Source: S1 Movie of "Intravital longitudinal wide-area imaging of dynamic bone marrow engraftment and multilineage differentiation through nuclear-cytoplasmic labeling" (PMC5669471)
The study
The authors transplant c-kit+ bone marrow cells from double-transgenic donor mice into wild-type C57BL/6 mice given sub-lethal irradiation (6 Gy). They then image the marrow of the skull (calvarium) in the living, anaesthetised recipients with a laser-scanning confocal microscope, on successive days after transplantation.

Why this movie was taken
It is one of the time-lapse recordings made at several positions 3 days after transplantation, to follow individual donor cells. Donor cells carry H2B-GFP (green, nucleus) and β-actin-DsRed (red, cytoplasm and nucleus). Host blood vessels are labelled by injected anti-CD31 antibody with Alexa Fluor 647 (shown blue in the paper's figures; the movie caption does not restate the colours). Single panel, one frame every 6 min for about 5 h; the printed clock is hours:minutes. Scale bar 50 µm. The white and yellow arrowheads were added by the authors to point out cells of interest.

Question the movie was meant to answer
What do individual transplanted cells do in the recipient's skull marrow over several hours on day 3, in their nuclei, number and position?

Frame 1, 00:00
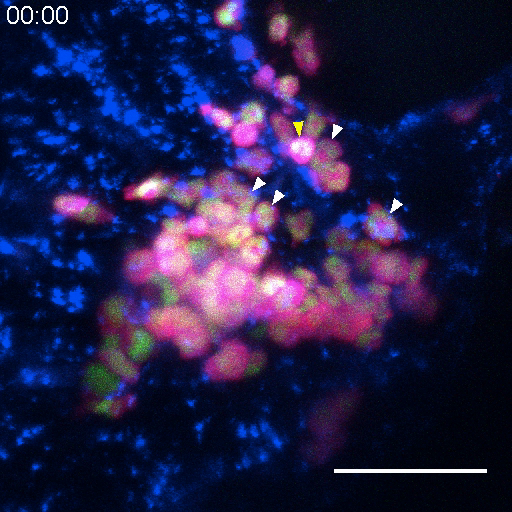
Donor c-kit+ cells, a mix of haematopoietic stem and progenitor cells, are rebuilding blood production in marrow emptied by irradiation. Normally such cells lodge near sinusoids and bone-lining stroma, which supply signals such as SCF and CXCL12, and then divide and differentiate. Every donor cell carries H2B-GFP on its chromatin, so mitosis or nuclear breakdown should be readable, while DsRed shows the cell body. Anti-CD31 marks the host endothelium. The recording asks whether individual cells divide, die, move or stay put.

By day 3 the donor cells have formed a crowded colony roughly 100 µm across, with looser cells strung along its upper edge. Local proliferation of a few founders probably built it, although repeated homing to one favourable site could give the same picture. Most cells are round and about 8–10 µm wide, with nuclei filling much of the cell, as expected of progenitors; a few at the margin are elongated, perhaps migrating or squeezed. The two reporters vary in ratio between cells, suggesting heterogeneous expression, though depth also affects this. CD31 is patchy rather than outlining continuous vessels, possibly reflecting irradiation-damaged sinusoids or antibody taken up by phagocytes. The arrowed cells mostly have diffuse, interphase-like chromatin; the one marked separately is unusually bright and compact, but its fate cannot yet be told.

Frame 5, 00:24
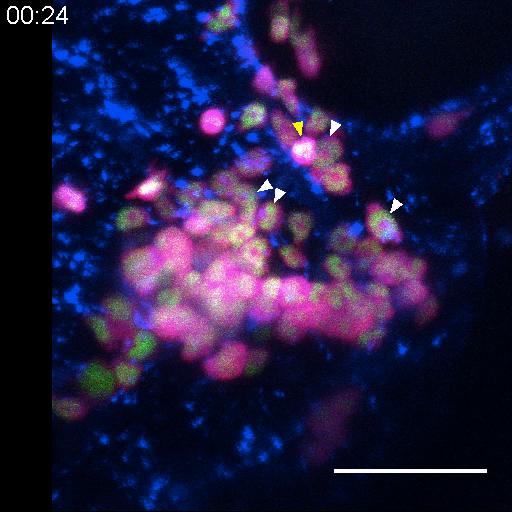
Individual donor cells crawl around the colony's margin while its core holds together, so day-3 engraftment already combines a sessile mass with a motile fringe. A round, DsRed-rich cell along the upper strand moves about 10 µm, mostly after 00:12. Another cell leaves the crowded edge beside the bright elongated cell and stays just outside. At the opposite flank, a tail cell moves outward by a similar distance. These net speeds, roughly 0.5 µm/min, suit actin-driven amoeboid crawling and are far too slow for free transport in blood. Motile myeloid progeny or searching progenitors could both behave this way; the labels cannot tell them apart.

The arrowed cells barely move relative to their neighbours, perhaps held by adhesion to stroma or simply by crowding. One of them, at the colony's upper edge, is probably preparing to divide: its H2B-GFP draws from an oval about 5.5 µm wide into a band about 4 µm wide by 00:24, with clear DsRed cytoplasm beside it, as chromosomes gathering on a spindle would look. The other arrowed nuclei stay broad. The separately marked nucleus remains bright and compact without fragmenting, so its fate is still open. A neighbour missing from the upper strand and one from the isolated pair probably crawled out of the optical plane; I see no sign of death.

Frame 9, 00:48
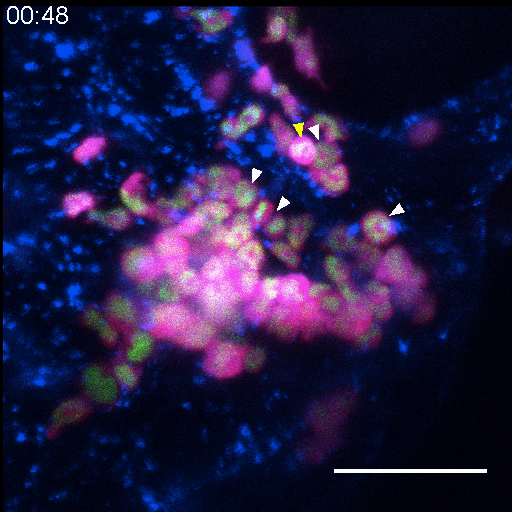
A donor cell at the colony's upper edge divides, so local proliferation is directly visible in this day-3 graft. Its H2B-GFP forms one narrow plate at 00:30, two parallel plates about 6 µm apart at 00:36, and two about 8 µm apart at 00:42, with DsRed cytoplasm around each. Together the two plates carry roughly as much H2B-GFP as the single plate did, which argues for segregated sister chromatids rather than a neighbour moving in. Separation within one six-minute interval suits abrupt cohesin cleavage at anaphase. By 00:48 one daughter's chromatin is broadening while the other stays a tight bar.

The outlying arrowed cell rounds up at 00:36 around a ring-like nucleus. That could be mitotic rounding or prometaphase, although mouse myeloid cells also have ring nuclei in interphase.

The margin stays motile. The bright elongated cell remodels abruptly after 00:36, extending DsRed-rich protrusions and then curving with its nucleus at one end, as in amoeboid migration. The round cell that moved earlier is gone by 00:30; it probably left the plane. A second nucleus now sits beside a strand cell, but with no mitotic figure seen, it may simply have crawled in.

The separately marked nucleus looks slightly dimmer and still has not fragmented.

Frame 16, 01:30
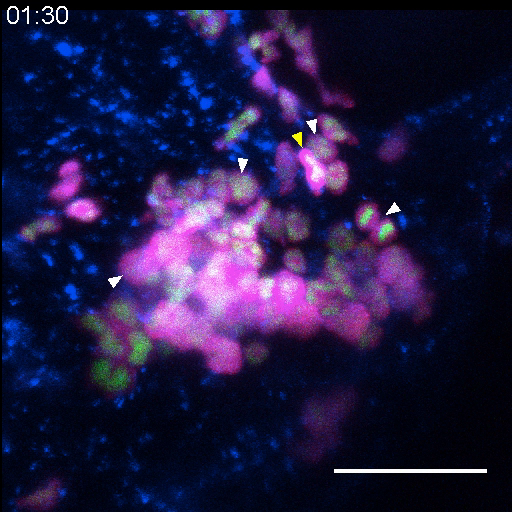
The outlying arrowed donor cell divides, so a second arrowed cell on the margin completes mitosis within an hour of the first. It stays round around condensing chromatin until 01:18. By 01:24 its H2B-GFP has split into two parallel bars about 6 µm apart, and by 01:30 these lie about 8 µm apart in separate DsRed bodies, as expected of late anaphase or telophase with cytokinesis. The long rounding, from 00:36, and fast separation suit a spindle checkpoint wait followed by abrupt cohesin cleavage. The ring seen earlier was therefore probably prometaphase, or a metaphase plate viewed from its pole.

The daughters at the colony's upper edge recover unequally. One nucleus spreads and dims to an interphase look by about 01:06. The other stays a narrow bar about 7 µm long, then thins into a streak by 01:30 without splitting, probably a nucleus squeezed between crowded neighbours or slow to decondense.

The separately marked cell elongates from about 01:00 to roughly 15 µm, wedging between its neighbours. This active shape change argues against apoptosis. The tail cell crawls away at about 0.7 µm/min, reaching the field's edge by 01:12. The newly arrowed flank cell shows no clear chromatin change.

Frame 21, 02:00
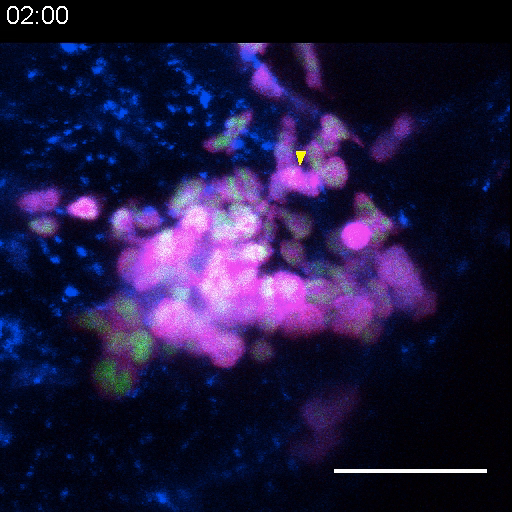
Two more arrowed donor cells divide together at 01:36, twelve minutes after the outlying cell, so several cells around the colony's margin are cycling. At the upper edge, H2B-GFP forms two parallel plates about 7 µm apart; beside the separately marked cell, a similar pair lies about 6 µm apart in the same frame. At 01:30 both cells still showed a broad, unresolved chromatin mass. Six minutes is too short to go from interphase to anaphase, so their chromosomes were probably already condensed but tilted or out of focus. The plates then dim and blur, as expected of decondensing daughter nuclei. The new daughters stay adjacent; the outlying pair loses its rounded shape, consistent with re-adhesion. Clustered timing could reflect related founders or simply a high division rate.

The arrowed cell at the opposite flank may divide too. Its DsRed body develops a cleft and looks like two rounded cells by 01:48, with compact chromatin in the outer one at 01:42, but no paired plates are resolved.

The separately marked cell shortens and turns sideways without clear chromosome separation, so it is remodelling. A strand cell stretches to about 20 µm and crawls outward at roughly 1 µm/min. A DsRed-rich round cell beside the outlying daughters appears only at 02:00; it probably entered the plane.

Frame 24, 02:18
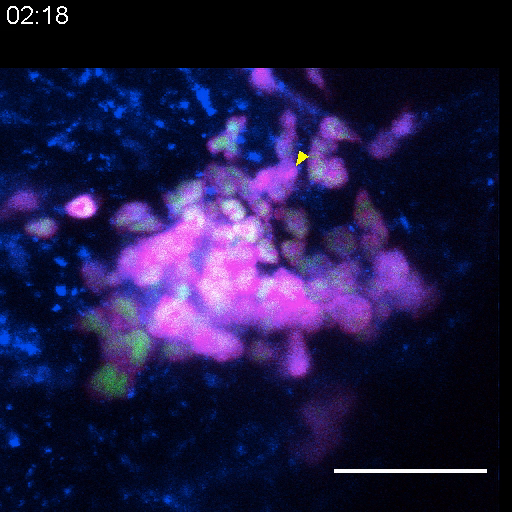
Visitors pass through the colony's fringe while its recent daughters settle, and I find no clear new division in this interval. Just inside the upper edge, an unmarked H2B-GFP mass looks bright and compact at 02:06 and stretches by 02:12. By 02:18 it resolves into one ring-like or two-lobed nucleus about 8 µm long. The ring-shaped nucleus next to it was already there at 02:06, so the pair need not be daughters; overlap in the crowd, or a nucleus moving into focus, explains it at least as well as mitosis.

The outlying daughter pair now tapers into elongated cells lying end to end, which strengthens the case for re-adhesion after cytokinesis.

The DsRed-rich round cell beside them moves about 10 µm to the nearby flank by 02:06, then merges into the crowd. At nearly 2 µm/min it outpaces the earlier crawlers, so it is perhaps a maturing myeloid cell. Its DsRed marks it as donor-derived; its lineage stays unresolved. Another DsRed-rich cell bulges from the colony's lower edge only at 02:18, by rapid crawling or entry from another plane.

The separately marked cell reshapes again, pulling its outer end back and shifting several µm toward the colony. It dims but does not fragment, so active remodelling still fits better than apoptosis.

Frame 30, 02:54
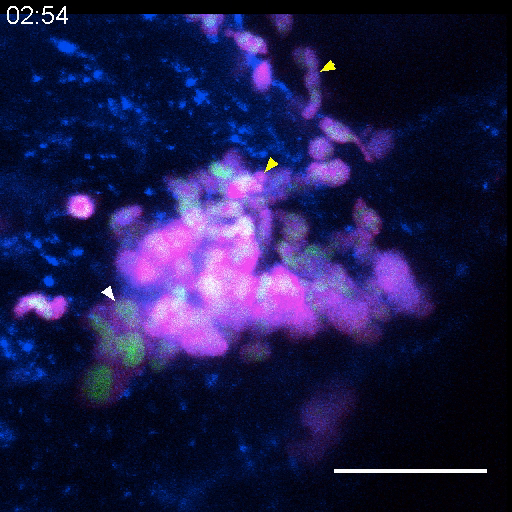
Fast cells patrol this colony while slower cells work through its edge. The DsRed-rich bulge at the lower margin is gone by 02:24, when a similar round cell sits about 50 µm away; if they are one cell, it moved at 8–9 µm/min. It then crosses onto the flank cells rich in H2B-GFP and is lost from view by 02:42. At 02:54 another donor cell, barely visible at the field's edge at 02:48, crawls in, stretched to about 17 µm with a long, bent nucleus. Such deformability suggests maturing myeloid cells, though no lineage marker confirms this.

The separately marked cell shifts 8–10 µm along the colony's upper edge, changing shape with its H2B-GFP unfragmented, so apoptosis looks increasingly unlikely. A newly marked strand cell bends and lengthens toward the colony, probably crawling along a narrow path.

The flank cells, one newly arrowed, stay put with diffuse chromatin; I see no clear division, so the earlier burst has paused in this plane.

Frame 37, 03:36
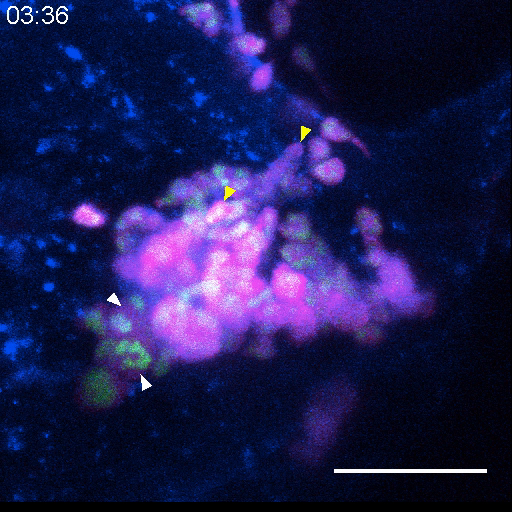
Mitosis resumes among the H2B-GFP-rich flank cells, while motile donor cells join the colony. The upper arrowed flank cell probably divides: its single nucleus narrows at 03:18 and looks clumpy at 03:24. At 03:30 two compact, roughly parallel bodies lie about 7 µm apart, and by 03:36 about 9 µm apart. A metaphase plate was not resolved, and a DsRed-rich cell overlies this spot at 03:24–03:30. The lower arrowed nucleus stays smooth until about 03:24, looks larger at 03:30, then breaks into bright, curled clumps by 03:36. Condensing chromosomes in prophase or prometaphase would look like this. Apoptotic fragmentation is less likely, because the clumps are irregular and the nucleus has not shrunk, but separation into daughters must settle it.

The bent cell that entered at 02:54 curls, then crawls to this flank at about 1 µm/min and loses its outline by 03:24; it may be the cell overlying the upper pair.

The arrowed strand cell travels nearly 30 µm into the colony's edge, fastest after 03:12, and stretches to about 20 µm. The separately marked cell also works inward, its H2B-GFP still unfragmented. The fringe therefore supplies cells to the colony as well as releasing them.

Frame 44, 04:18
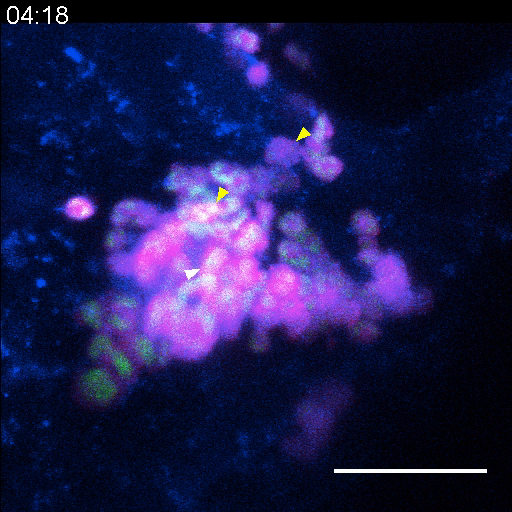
The lower arrowed flank cell completes mitosis, which settles the earlier doubt: its H2B-GFP clumps were condensing chromosomes, not apoptotic fragments. They align into a tight bar by 03:42, hold it at 03:48, and have separated into two parallel masses about 10 µm apart by 03:54. From visible clumps to segregation took about 18 minutes, much faster than the long rounding of the outlying cell. The daughters stay adjacent and their chromatin dims and broadens by 04:18, as expected of nuclei re-forming. The upper arrowed cell's two bodies persist as neighbouring nuclei, which strengthens the case for division there too.

A DsRed-rich cell emerges at this flank by 03:48, edges outward, and is gone by 04:06; it may be the bent cell that merged here earlier.

The arrowed strand cell shortens into a sphere about 11 µm wide by 04:06, with diffuse chromatin, so it has probably paused crawling, although early mitotic rounding is possible. Its neighbour loses a thin trailing process. The separately marked cell remains unfragmented within the colony's edge. The newly arrowed core cell shows no clear mitotic figure yet.

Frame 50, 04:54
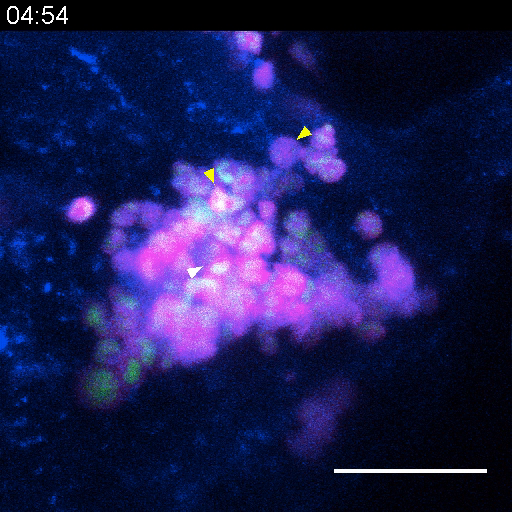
The newly arrowed core cell probably divides as the recording ends, so mitosis reaches the crowded core as well as the margin. Its H2B-GFP starts as a long, upright nucleus and narrows by 04:36 into a slanted bar that is still single at 04:42, suiting a metaphase plate. At 04:48 the bar is replaced by two masses about 5 µm apart, lying either side of its former position; by 04:54 they are about 6 µm apart, one bright and compact, the other dim. Anaphase tilted out of the optical plane would look like this. A crowded neighbour coming into focus as the second mass is still possible, and there are no later frames to show re-formed nuclei.

The separately marked cell turns back toward the colony's upper edge, rounding up from a stretched form and moving about 5 µm, mostly after 04:36. A neighbour rich in H2B-GFP now shows beside it, so the two may be trading places. Its chromatin has still not fragmented, which fits a persistently motile cell.

The arrowed strand cell stays round with diffuse chromatin for nearly 50 minutes, so a pause in crawling fits better than early mitosis. A faint, drawn-out DsRed-bearing cell crosses the field's far margin only at 04:42, probably rapid transit. The flank daughters stay together without dividing again.

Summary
Donor progenitors form a crowded colony about 100 µm across in irradiated marrow, and by day 3 the colony combines local division with cell traffic. H2B-GFP shows five arrowed cells clearly segregating chromatin: one at the upper edge at 00:36, an outlying cell at 01:24, two more around the upper margin at 01:36, and an H2B-GFP-rich flank cell that condenses by 03:36, aligns by 03:42 and separates by 03:54. Daughters stay adjacent at first; the outlying pair later elongates, as if re-adhering.

Meanwhile fringe cells change shape and crawl, mostly at 0.5–2 µm/min, probably by actin-driven amoeboid migration. Some leave the colony; the strand cell travels nearly 30 µm to its edge by 03:36, then rounds and stays round to the end. The cell marked from the start shifts roughly 30 µm in all, its chromatin never fragmenting. The core keeps its place, held perhaps by stromal adhesion or by crowding. In other calvarial studies, donor clusters were larger by day 4 than day 1 (PMC5343427), and transplanted stem and progenitor cells were still moving at day 3 (PMC4649139). Sinusoidal and stromal signals probably sustain this growth, but the movie does not test them.

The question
Largely answered for individual cells. Five divisions are clear (00:36, 01:24, two at 01:36, 03:54), and each turns one cell into two neighbours. Two are probable: the upper flank cell at 03:30 and the core cell at 04:48, the last without later frames to confirm it. One is only possible, the opposite-flank cell whose DsRed body clefts by 01:48. Other cells migrate without dividing, best shown by the two cells followed with separate marks. I saw no convincing death. Net colony growth is not answered, because cells enter and leave the single plane and the crowded core hides nuclei. The six-minute interval also weakens tracking of fast cells, and the labels do not identify stem cells or lineages.

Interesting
1. Four marginal cells divide within about an hour, three of them within 12 minutes, followed by no clear division until the flank cells nearly two hours later. They could be related founders still in step, or chance in a fast-cycling population. Low confidence. Multicolour clonal labels and a FUCCI cell-cycle reporter in 3D would test this.

2. The CD31 signal in the vascular patches falls by about 15% while the same channel rises about 50% over the donor cells, whose DsRed stays level. DsRed bleed-through alone would not give this, and a simple gain change would have raised the vessels too. Donor cells might bind or take up antibody, since CD31 is known on haematopoietic as well as vascular cells of the marrow (PMC2394654); bleaching of the patches, rising background and uneven display processing remain possible. Low to moderate confidence. Isotype-antibody and single-label controls, plus flow cytometry, would separate these.

3. The flank holds cells rich in H2B-GFP but poor in DsRed, including a large nucleus about 11 µm wide that persists without visible division. They may be a distinct lineage, such as early megakaryocytic cells, or a clone with uneven transgene expression. The difference is fairly clear, its cause is not. CD41 and Ter119 staining and DNA-content measurement would help.

